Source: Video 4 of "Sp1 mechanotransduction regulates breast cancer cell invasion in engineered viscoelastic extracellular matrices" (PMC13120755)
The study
The authors embed human breast cells in 3D alginate-collagen I hydrogels whose stiffness, stress relaxation and collagen density can be set independently, giving eight matrix conditions, and test how these properties affect cell shape, invasion, migration and gene expression.

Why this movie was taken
It is part of the live-cell migration assay. Single MDA-MB-231 metastatic breast cancer cells were stained with R18, a membrane dye (shown in white), and encapsulated. The file has no descriptive caption; from the text and file order the gel is most likely Stiff-Fast with low collagen: stiff (about 2-4 kPa), fast stress relaxing, 0.5 mg/ml collagen I. Collagen and alginate are not labelled. No drug is mentioned for this assay. Single panel; confocal, 10x air objective, maximum projection of a 100 µm thick stack, begun on day 2 after encapsulation and recorded for about 16 h. About 67 distinct frames; the printed clock (0:00:00 to 0:01:06) advances about one second per frame and does not appear to be real time. Scale bar 200 µm.

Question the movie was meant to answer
How do the shape and position of individual cells behave over time in this matrix?

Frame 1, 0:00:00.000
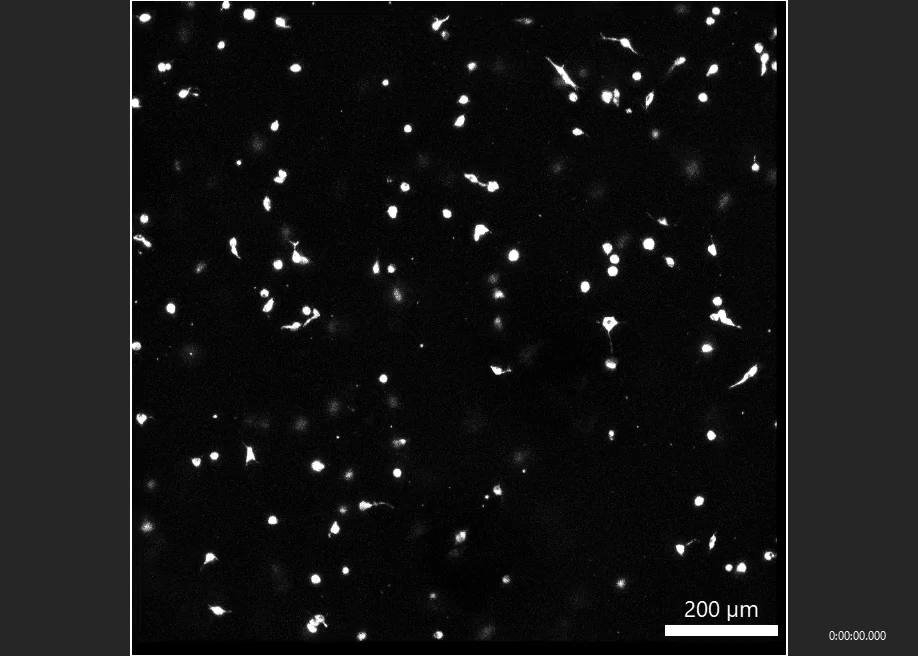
These are single MDA-MB-231 cells, a mesenchymal-like breast cancer line, two days after being enclosed in an alginate-collagen I gel. Collagen supplies adhesion sites that integrins can grip. Alginate offers none, and mammalian enzymes cannot cut it (PMC6175826), so it confines the cells. From other work, a cell in such a nanoporous network advances by pushing out actin-driven protrusions and pulling with actomyosin. Fast stress relaxation should help, because the matrix yields and rearranges under sustained force; high stiffness and sparse collagen probably work against it. The movie probes which influence wins, cell by cell.

The population is already divided. Many cells remain compact and round, roughly 15-20 µm across, as expected of cells that have not opened space or gained traction, although rounding for division or death would look similar. A minority, roughly a fifth, have polarised into spindles up to about 80 µm long or extend thin processes, so this matrix permits some spreading. One angular cell, its dark centre probably the nucleus that R18 leaves unstained, sends a fine process of about 50 µm toward a rounded neighbour; the projection cannot prove they touch. The spindles point in various directions, giving no hint of a shared guidance cue. Whether protrusion becomes migration cannot be judged yet.

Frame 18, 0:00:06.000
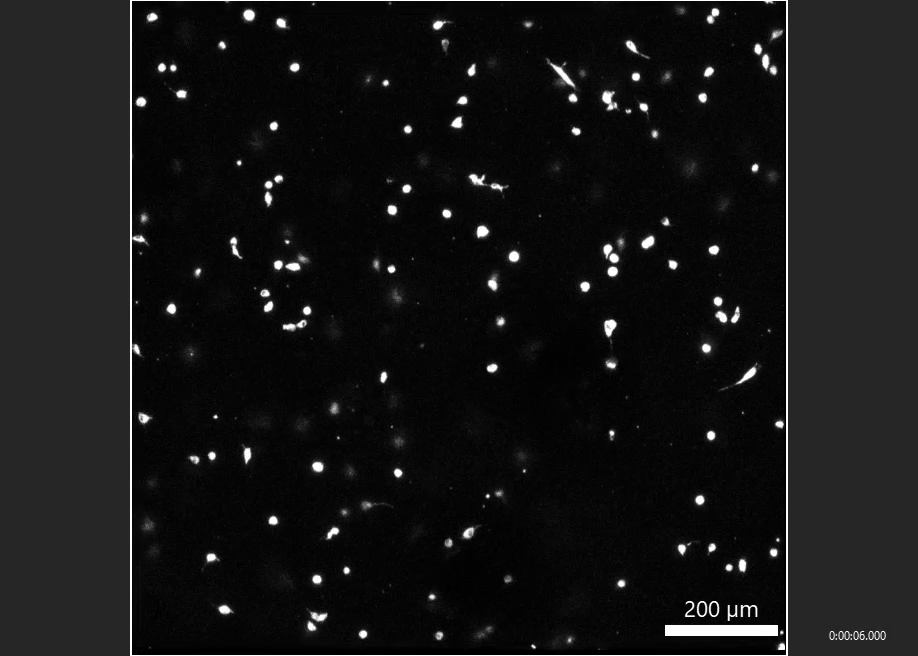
The spread cells are mostly pulling in rather than advancing over this interval, probably about an hour and a half if 16 h is divided evenly among the frames. A branched cell loses its fork and becomes nearly round within the first two or three recorded frames, a nearby pair of spindles shortens into compact bodies, and several other cells withdraw their processes. Actomyosin contraction after weak adhesions release would explain such quick retraction, and sparse collagen might favour it. A response to the start of imaging, or rounding for division, cannot be excluded.

Not all adhesion is failing. The long spindle holds its shape, another lengthens its thin tip, and the fine process toward the rounded neighbour persists while its cell becomes teardrop-shaped. One formerly round cell now extends irregular processes, so the two shapes interconvert. Most round cells stay in place; a few polarised ones shift about 10-20 µm. Protrusion so far yields little net migration.

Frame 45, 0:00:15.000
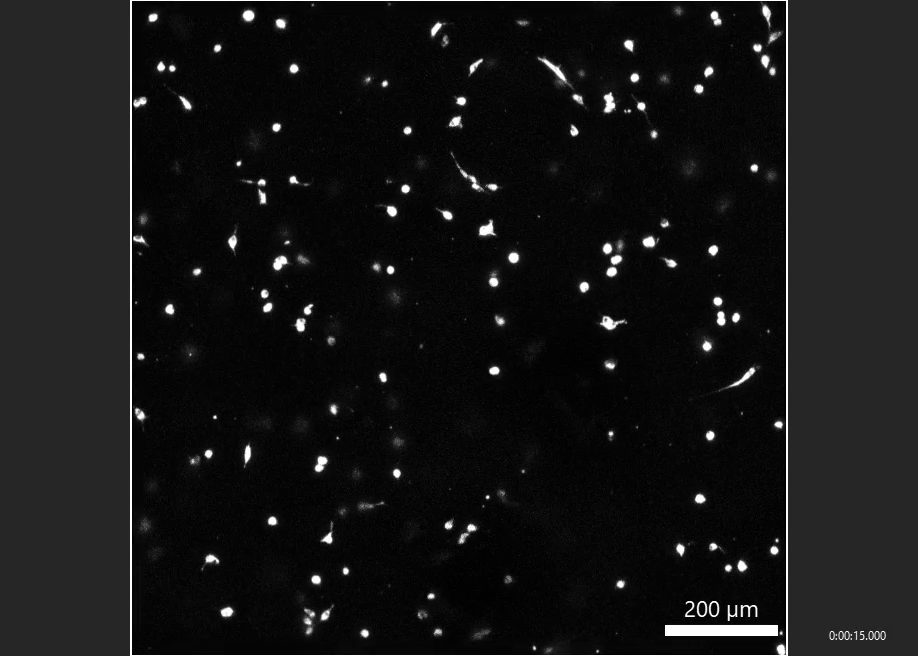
The balance now tips from retraction toward re-extension, over roughly two hours by the same even-spacing estimate. Previously compact cells break symmetry: three neighbouring round cells sprout processes, and others become spindles. In the pair whose one member had sprouted irregular processes, the other cell draws up compact, then sends out a process gradually, faster near the end, reaching about 75 µm overall. A bipolar cell that had lost one of its two tails regrows it, then rounds up late. Retraction therefore looks reversible rather than a lasting loss of adhesion; actin-driven protrusion probably regains collagen anchorage or a path through yielding gel.

Other cells appear to round up to divide. The teardrop cell drops its fine process toward the rounded neighbour, turns smooth, then abruptly shows two lobes before arms grow out sideways. A tailed cell loses its tail, is round for about half an hour and is two separate bodies late in the interval; a large round cell also becomes two. This order fits mitotic rounding, as MDA-MB-231 cells do in collagen gels (PMC7887597), though unlabelled chromosomes and projection overlap leave it unproven.

Cell bodies lag behind protrusions: one newly tailed cell shifts about 25 µm, but the long spindles and many round cells hold position.

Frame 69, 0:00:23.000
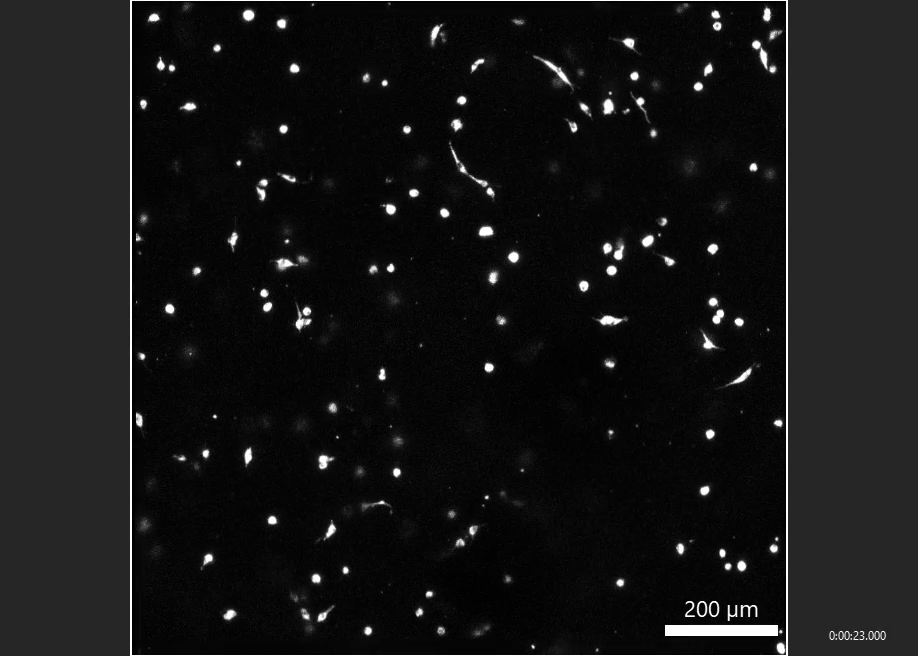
Protrusion and retraction now run side by side in different cells, over roughly two hours on the even-spacing estimate, so each cell seems to set its own cycle rather than follow a field-wide cue. A cell that had rounded within the last hour or so spreads again midway, a long-round cell sends out a fork late, and a clustered cell raises a process of about 35 µm near the end. Meanwhile, a spiky cell smooths into a compact body and a tailed neighbour becomes round. Another tailed cell rounds up, then elongates along a new axis without splitting, a complete reset probably reflecting lost anchorage followed by fresh actin polarity.

Some cells stabilise an axis. The many-armed body that had shown two lobes draws out into a bipolar spindle, so it may hold two cells pressed together. The 75 µm process becomes part of a strand over 100 µm long with at least two swellings along it, which suggests several cells in line more than one cell filling its own path.

A few compact cells shift about 10-17 µm with no process or only a brief stub while neighbours stay put, arguing against bulk gel drift. Amoeboid-like movement is possible, though 10x imaging could miss fine processes. Round shape therefore does not prove immobility.

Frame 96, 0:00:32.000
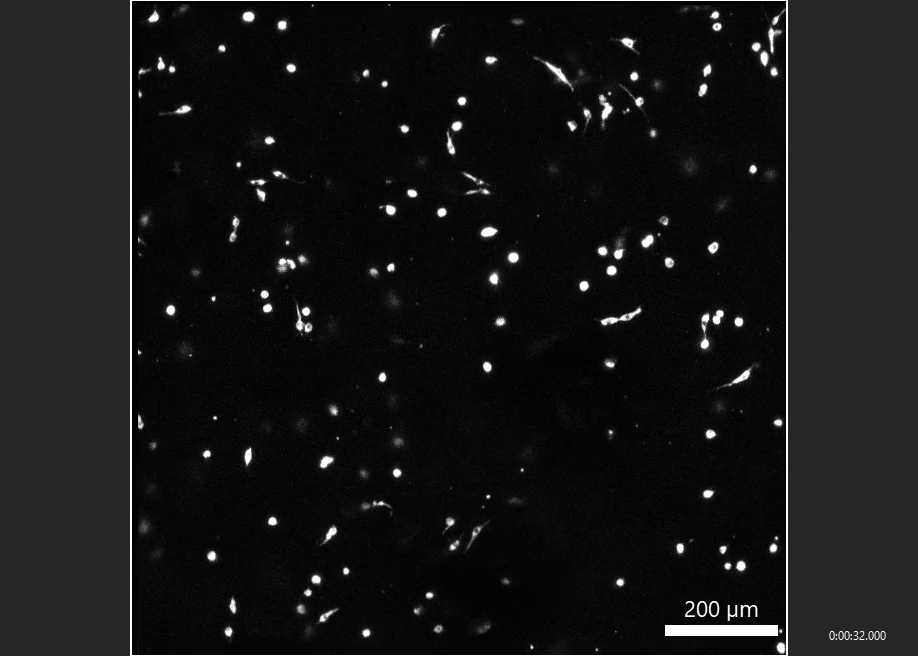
The cells now show that long shapes can be shared and temporary. A strand over 100 µm long thins at its middle and parts late in the interval, leaving a shortened spindle at one end and two slender bodies at the other, so several cells lay end to end, perhaps using one opened track.

The recent bipolar spindle parts early into two bodies, which then lengthen in line. It had shown two lobes hours before, so this is more likely two existing cells pulling apart, perhaps sisters, than a fresh division.

A clearer candidate division comes from a cell that had lost its processes and stayed round for about two and a half hours. It becomes two bodies early; each then elongates, and they end about 50 µm apart. Space opened in the yielding gel probably lets sisters separate, but chromosomes are unlabelled.

Elsewhere, the cell that had just sent out a fork pulls in its arms and rounds, then a nearby round cell polarises, shifts about 30 µm and extends a thread toward it; contact remains unproven. One compact cell shifts about 30 µm, briefly oval but without a resolved protrusion, while many neighbours stay put. This suggests that local anchorage or cell state, more than the bulk gel alone, determines who moves.

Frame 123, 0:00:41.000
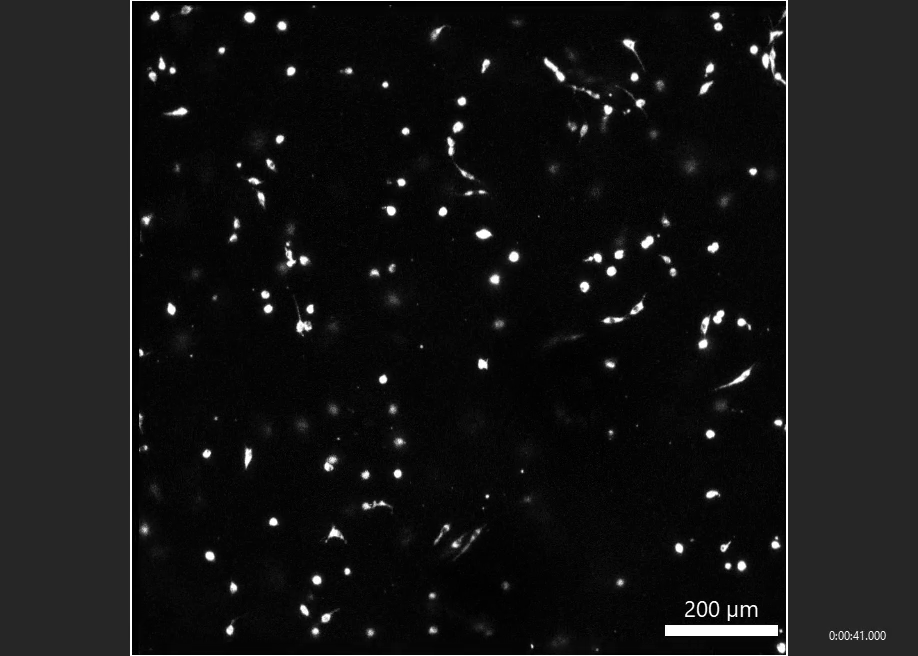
Some cells now appear to leave migration to divide. A spindle about 90 µm long draws its processes in late in the interval, becomes one compact body, then two bodies in line by the next recorded frame or so. A second elongated cell pulls in its arms a little earlier, is round for roughly half an hour by the even-spacing estimate, then becomes two touching bodies. A third, the fine-tailed cell that had just rounded, looks two-lobed at once and separates into two bodies about an hour and a half later. Rounding followed by cytokinesis fits this order and speed better than chance overlap, although chromosomes are unlabelled. If so, these cells dismantle their adhesions and push space open as they elongate and cleave, as MDA-MB-231 cells do in collagen gels (PMC7887597); a yielding matrix should make that easier. Some retractions here therefore probably prepare for division.

Migration continues elsewhere. One round cell elongates slightly, shifts about 25-30 µm mostly early, then rounds again, showing that displacement can be a brief burst. Another compact cell raises a short process, and a cell lower in the field grows three arms, while many round neighbours barely move.

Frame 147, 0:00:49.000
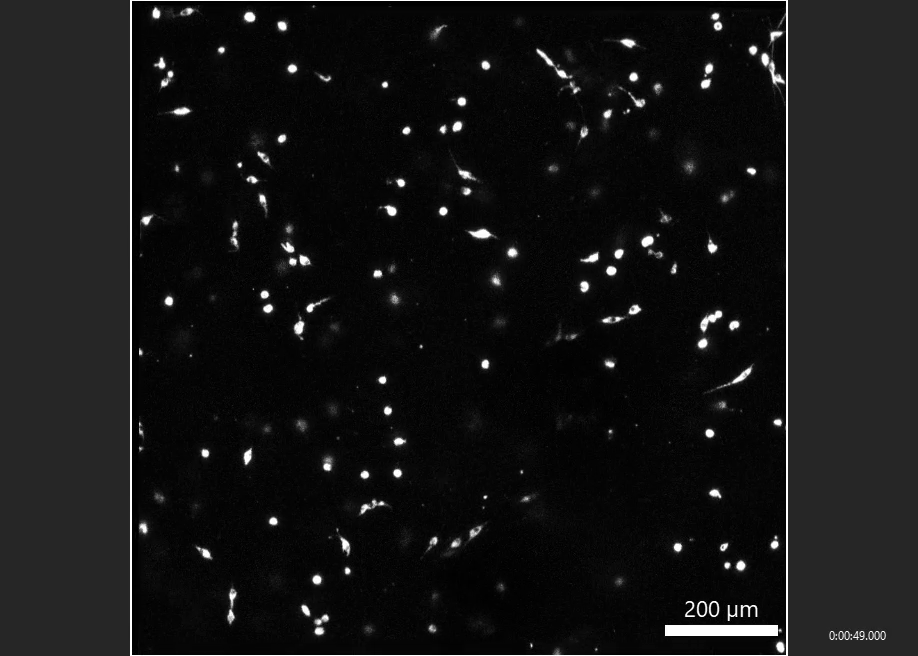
Some cells now turn polarity into real displacement, over roughly two hours by the even-spacing estimate. A small cell lengthens into a curved spindle and travels about 40 µm, spread across the interval, the clearest sustained migration lately. A three-armed cell narrows to a bipolar shape as its body shifts about 30 µm, its trailing arms thinning to threads; probably one protrusion wins and actomyosin pulls in the rest.

The touching bodies formed when the second elongated cell rounded, probably sisters, separate early: one settles beside a round neighbour and rounds, while the other slides down toward the spindle ahead. They may be using space already opened, but track and collagen are unlabelled. The pair left by the earlier candidate division, once about 75 µm apart, closes to about 40 µm and aligns end to end, so sisters can meet again as well as part.

Elsewhere, a plump cell grows tips at both ends to about 50 µm, and the remaining long tapered spindle extends its tail, then draws part of it back, with little body movement. The fine-process cell of a small cluster loses and regrows its process, while a neighbour throws out a process of about 45 µm, withdraws it within a frame, then extends it again along the same line. Protrusion so far still often fails to become migration.

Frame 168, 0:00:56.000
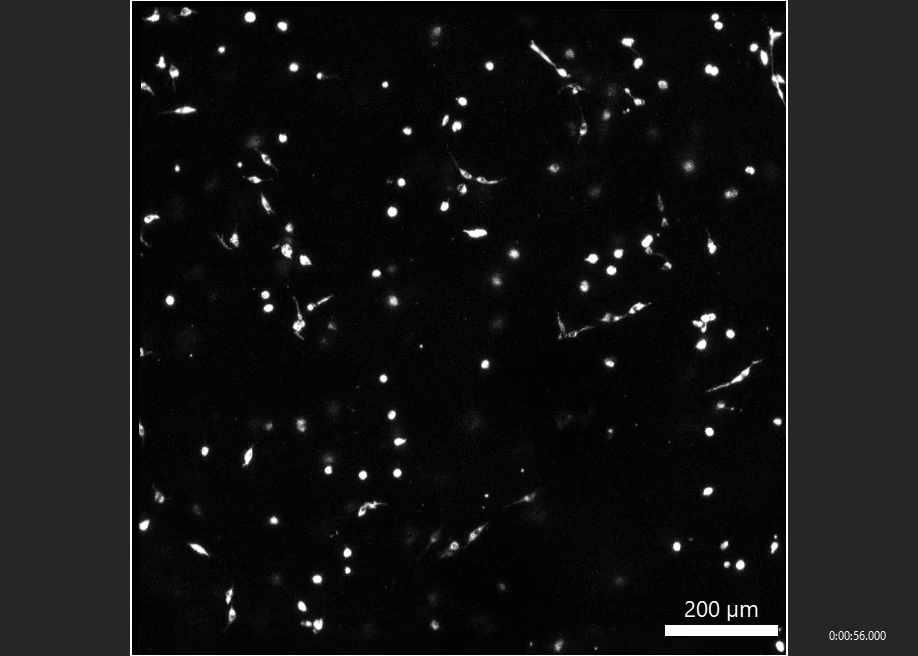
Several cells now extend along shared lines, probably because a path already opened in the yielding gel, or collagen remodelled along it, is easier to enter than intact matrix. Behind the two in-line bodies left by the old bipolar spindle, a dim cell grows a branch and reaches toward them by about mid-interval, making a strand of roughly 160 µm. The pair's own bodies barely advance, so this is linkage more than migration, and contact is unproven in projection.

Reversal continues alongside. The small migrating cell goes about 25 µm further, rounds, then starts back. One process of about 45 µm collapses and re-forms along the same line. The plump cell partly pulls in its tips, while the long spindle extends to about 110 µm with its body nearly still. One compact cell shifts about 30 µm early to settle against a round neighbour, stretching briefly in a single recorded frame as it goes.

A two-tailed spindle draws both tails in, is round for about half an hour, then begins to spread as a compact neighbour moves about 25 µm toward it; this rounding could precede division. A dim tailed cell also resolves into two bodies in line, by division or because a hidden neighbour comes apart.

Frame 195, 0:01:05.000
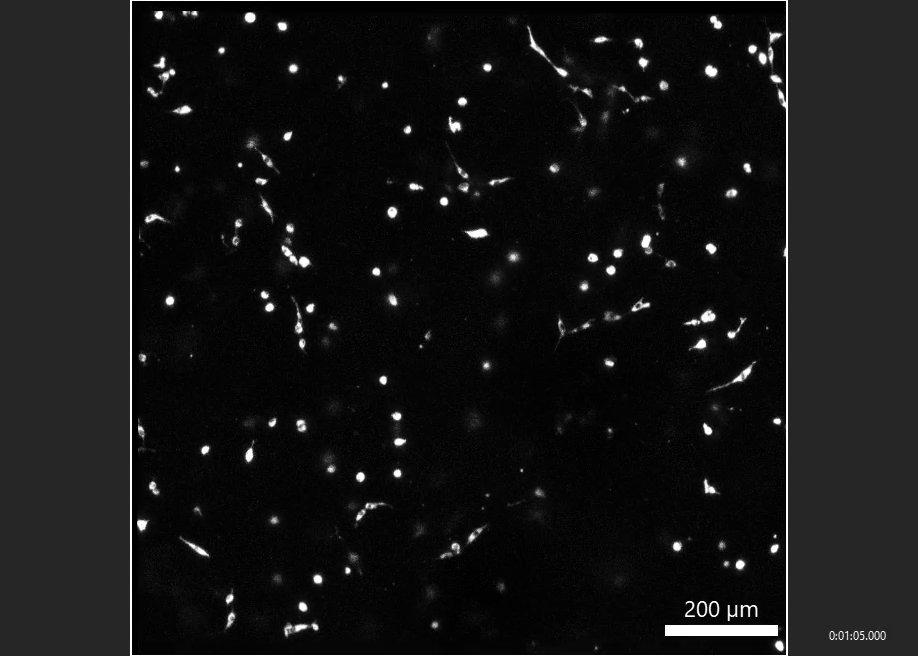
The cells still reorganise without a common direction, so up to about 16 h into recording this matrix lets them change shape more readily than it lets them travel. The small migrator retraces most of its outward path, ending this stretch roughly 40 µm back from its furthest point and close to where its main run began; the space it opened is probably easier to re-enter than fresh gel. One process of about 45 µm that had repeatedly extended and withdrawn collapses again by the next recorded frame, which suits abrupt adhesion release.

The spindle that had rounded now spreads out several tips and separates into two bodies in line, rounding first and splitting after, so division is plausible. The forked cell and the curved-tailed cell also resolve into two, but each had shown two bodies earlier, so overlapping cells coming apart explains them better.

Shared lines differ in persistence. The strand of about 160 µm holds, and the slender cell formed from the divided long spindle stretches to about 115 µm along its line. Two cells of the curved chain part late, so their alignment reflected no lasting attachment. A round cell elongates and shifts about 25 µm late.

Protrusion remains unreliable: one round cell raises processes midway, then mostly withdraws them, while others sprout late. Many round cells stay put, probably lacking traction or a usable path, though viability was not measured.

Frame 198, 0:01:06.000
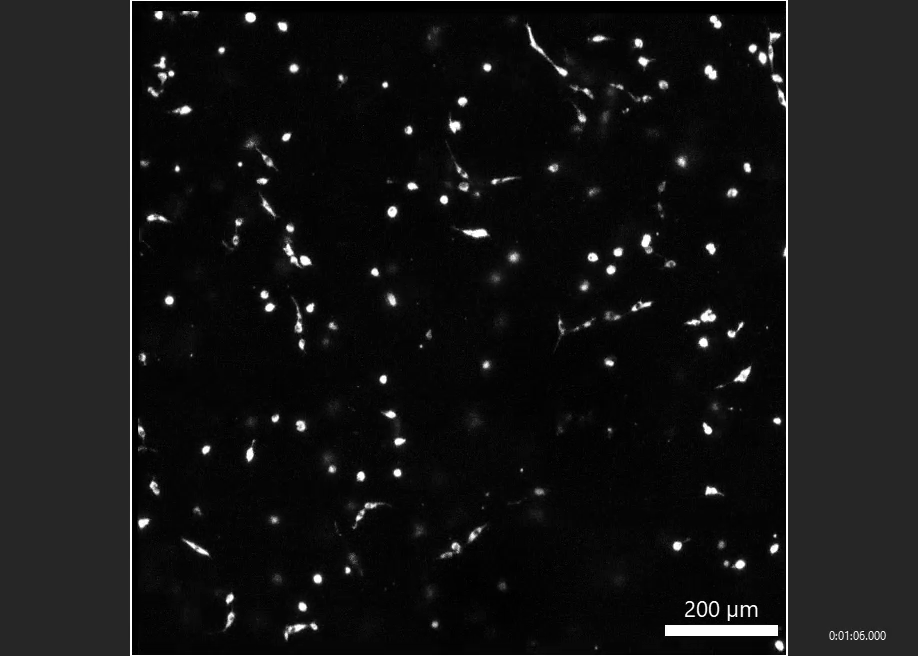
Over this last recorded step, roughly a quarter of an hour on the even-spacing estimate, the cells keep remodelling faster than they travel. The plump cell that had withdrawn its tips sends one out again, lengthening to about 60 µm, and a round cell in a vertical row of three stretches sideways into a tapered shape. Meanwhile, a teardrop cell rounds up and a short-tailed cell becomes more compact. The long spindle shortens at both ends to about 70 µm while its body stays nearly in place, so even a long-lived axis did not carry that cell forward. Local actin protrusion and actomyosin retraction, probably with weak anchorage, would explain these opposite changes.

One large compact body separates slightly into two. These are the compact cell and the round neighbour it moved against more than three hours earlier, so they are old neighbours shifting against each other and not a new division. The strand of about 160 µm persists and its forked end cell narrows along it, consistent with a shared path. Many round cells remain in place.

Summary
MDA-MB-231 cells in this alginate-collagen gel repeatedly switch between compact and protrusive shapes, and only some of that activity becomes travel. Probably actin pushes processes out, collagen gives traction, actomyosin pulls them back and the yielding gel lets space open; none of these was labelled or perturbed. At clock 0:00 most cells are round and roughly a fifth of bodies are elongated. Processes mostly retract by 0:06 (about 1.5 h, assuming even spacing), when the elongated share is near one in seven; many re-extend by 0:15 (about 4 h), and the share climbs to about 0.3 by the end. Throughout, protrusion and retraction run side by side in neighbours. From about 0:09 to 0:61, roughly seven cells round up or are already round and then become two bodies, probably by division. One small cell travels about 65 µm from 0:41 to 0:53, the clearest sustained migration noted, then retraces most of it. A strand of about 160 µm, probably several cells end to end, forms by 0:56 and persists to 0:66 (printed 1:06), while many round cells stay put throughout.

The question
The movie answers this partly. Individual shapes are plastic: cells round, polarise, branch and change axis, often within one or two recorded frames (0:06, 0:15, 0:23, 1:05). Positions change less. Of about 80 bodies that can be followed almost throughout, the median ends only about 12 µm from its start, about 30% end beyond 20 µm and very few beyond 40 µm. Movement often comes in short bursts of about 20-45 µm (0:32, 0:41, 0:49) and can be reversed. The long spindle stretches to about 110 µm by 0:56, then shortens with its body almost fixed, so elongation does not guarantee migration. Projection hides depth movement, crowded identities are uncertain, and fast or clustered cells are under-represented among those followed. Three companion movies of the assay show fewer elongated bodies, but their display contrast differs and their conditions are not confirmed here, so this behaviour cannot be assigned to stiffness, relaxation or collagen.

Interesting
1. Cells line up end to end, as in the strand at 0:56-1:06, and one migrator returned along its own route (0:53-1:05). They might share a channel opened in the gel, or collagen aligned by earlier cells. In plastic alginate networks, MDA-MB-231 protrusions do open lasting channels (PMC6175826). The alignment here is clear, its cause is not, and projection may overstate contact. Imaging labelled collagen and gel-embedded beads in full 3D, then checking whether later cells enter vacated paths, would test this.

2. One compact cell shifts about 30 µm without a resolved process (0:32), suggesting amoeboid-like movement or passage through existing space. Confidence is low, since a similar shift (0:50) showed a stretched shape in just one frame, so short-lived processes can be missed between frames. Faster, higher-magnification actin imaging with bead tracking, plus ROCK or integrin inhibition, could separate these.

3. Most convincing splits follow rounding (0:09, 0:15, 0:25, 0:40, 0:61), and several products then lie in line, separate or meet again. Division in a confining gel could seed chains of daughters. I am moderately confident for these; other in-line separations (0:58, 0:62, 1:06) involve bodies already seen as two and are better read as overlapping neighbours. A histone reporter with lineage tracking would decide.

